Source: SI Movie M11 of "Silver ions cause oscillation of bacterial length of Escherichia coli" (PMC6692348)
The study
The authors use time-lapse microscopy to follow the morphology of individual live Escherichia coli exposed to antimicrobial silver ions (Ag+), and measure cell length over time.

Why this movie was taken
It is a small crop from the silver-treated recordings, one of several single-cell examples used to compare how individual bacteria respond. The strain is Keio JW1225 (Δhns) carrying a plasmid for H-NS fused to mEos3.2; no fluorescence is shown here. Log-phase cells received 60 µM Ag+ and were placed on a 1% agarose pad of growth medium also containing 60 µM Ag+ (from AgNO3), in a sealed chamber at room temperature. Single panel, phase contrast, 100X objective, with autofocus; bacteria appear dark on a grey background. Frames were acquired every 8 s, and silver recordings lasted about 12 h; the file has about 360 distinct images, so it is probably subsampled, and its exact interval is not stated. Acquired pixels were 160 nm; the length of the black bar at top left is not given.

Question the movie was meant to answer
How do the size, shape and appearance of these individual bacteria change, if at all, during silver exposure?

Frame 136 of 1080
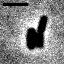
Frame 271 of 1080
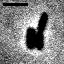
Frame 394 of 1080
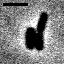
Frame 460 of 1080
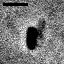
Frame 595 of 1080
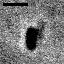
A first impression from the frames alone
The ghost recoils mainly at the free end, although both ends had elongated. Between frames 394 and 401 the free tip of the long body pulls back well behind its last intact position and ends short of its frame 1 position. The rod-side end loses much less. Before lysis both ends had advanced, and the rod-side end slid slightly past the arrested rod's lower end, so it was not simply glued to the rod. Loss of turgor is known to shorten the sacculus. A one-sided loss suggests either that the outer half carried more elastic strain, perhaps stretch and not new wall, or that the inner half and bend were anchored to the pad or rod, or that the outer polar cap emptied to invisibility. Total recoil is similar in size to the earlier elongation, so part of the 'growth' could have been reversible stretch.

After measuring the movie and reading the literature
Burst bacterial pair shrinks mostly at free end
In the one burst recorded here, a constricted pair of silver-treated E. coli lost roughly 1 µm at its free end within minutes, most of it within seconds, and much less at the end lying beside another cell; why the ends differ was not tested.

What cannot be tested comes first. There is one burst, so repetition, cause and wall strain are open; no second abrupt lysis was found in either full-field movie.

Within that one event the observation holds. A long dark body beside an arrested rod elongates at both ends, then loses contrast between frames 393 and 395; the paper's panels narrow this to 8 s. The free end had advanced 3.4 px and the rod-side end 2.5 px (0.16 µm per px). By frames 397-404 the free end had withdrawn 7.0 px and the rod-side end 1.5 px. The split weakens later, to 7.7 against 2.8 px by 420-460, although the lower ghost is then faint. "Mainly at the free end" is right; "only" would be wrong. The less clipped parent movie gives about 3.3 to 1. Clipping, equal at both ends, cannot create the difference, and the rod's left edge did not drift. The small slide past the rod is real, 0.35±0.11 px.

The vacated cap shows no residue. A spike-in shows that a remnant as dark as the lower ghost should have been seen, but a fainter wall could hide in the halo.

The body is not one uniform rod. It is constricted at the bend from the start, the 1963 panel shows the notch, and the legend speaks of two cells. Recoil also exceeds the earlier growth, and turgor already stretches a cell at frame 1, so similar lengths do not show that growth was reversible stretch.

The best reading, inferred, is contraction on tension loss with unequally restrained ends. E. coli walls shorten on turgor loss and more on lysis, and polar adhesion alone makes ends move unequally. I first favoured the neighbouring rod as the restraint. A control weakened that: of four separate M1 cells that shrank without a touching neighbour, three did so unequally, for example 0.75 against 3.25 M1 px. They shrank slowly and stayed dark, so they are not lysis controls, but unequal ends do not need a rod. Different strain or compliance in the two halves remains possible, because position and cell identity are confounded.

The paper prints frames that show the recoil but reports only the burst. I rate this a sound, ordinary, single-event observation of low novelty. A wall label and isolated lysing cells would settle the cause.

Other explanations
1. The two halves (two cells or nearly so) differ in strain or wall compliance, about 0.25. For: constriction; with a fixed bend the upper half shortens about 30% and the lower about 5-15% depending on time; separate cells also shorten unequally (3 of 4). Against: nothing decisive; contact with the rod and cell identity are confounded, n=1.

2. Free cap became invisible rather than retracting, about 0.15. Against: the vacated cap is -13 to -14 grey levels, brighter than its flanks. The matched spike-in recovers added material: a 20-level ghost gives +4 to +5, a 35-level ghost +18 to +19, so a remnant as dark as the lower ghost (47-25 levels, 397-470) should show. For: halo can offset about 14 levels, so a wall remnant fainter than about 10-15 levels is not excluded; no label.

3. Clipping, drift or focus as the whole cause, below 0.03. Against: M1 agrees, rod left edge stable, clip bias small and equal at the ends. The rod bottom did shift about 0.7 px at lysis, so the small rod-side values carry that uncertainty.

4. Earlier growth was reversible stretch, about 0.07. Recoil exceeds elongation (8.5 raw, about 7 corrected, against 5.9 px) and normal turgor strain pre-existed, so similar size is not evidence. Not excluded.

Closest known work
Nearest: PMC8418109 (opened). Same: E. coli wall shortens on turgor loss and further on lysis. Differs: detergent and sucrose, whole-cell length, no silver. Left as new here: only the end-by-end split in one silver burst.
PMC3869158 (opened): sudden bursting to cell-shaped ghosts after hypo-osmotic shock; passages read give no end-by-end recoil.
PMC5856753 (opened): asymmetric polar adhesion makes the two ends of a growing E. coli move unequally, without any neighbour; growth, not lysis.
PMC8372035 (opened): beta-lactam lysis mechanics; no one-ended recoil in passages read.
PMC6089221 could not be opened.
Searches 19, 20, 22-24, 30, 31 found no report of one-ended recoil in silver-lysed cells; they cover titles and abstracts only.

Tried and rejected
Clipping, drift and focus as the whole cause: rejected. Invisible cap as dark as the lower ghost: disfavoured by strip test plus spike-in; a fainter one stays open. Pinning by the rod as necessary for unequal ends: weakened by isolated shrinking cells. Uniform strain about one anchor: not clearly supported. Second lysis in M1 or M2: none, with the detector finding the known one. First tip script failed and was rerun.

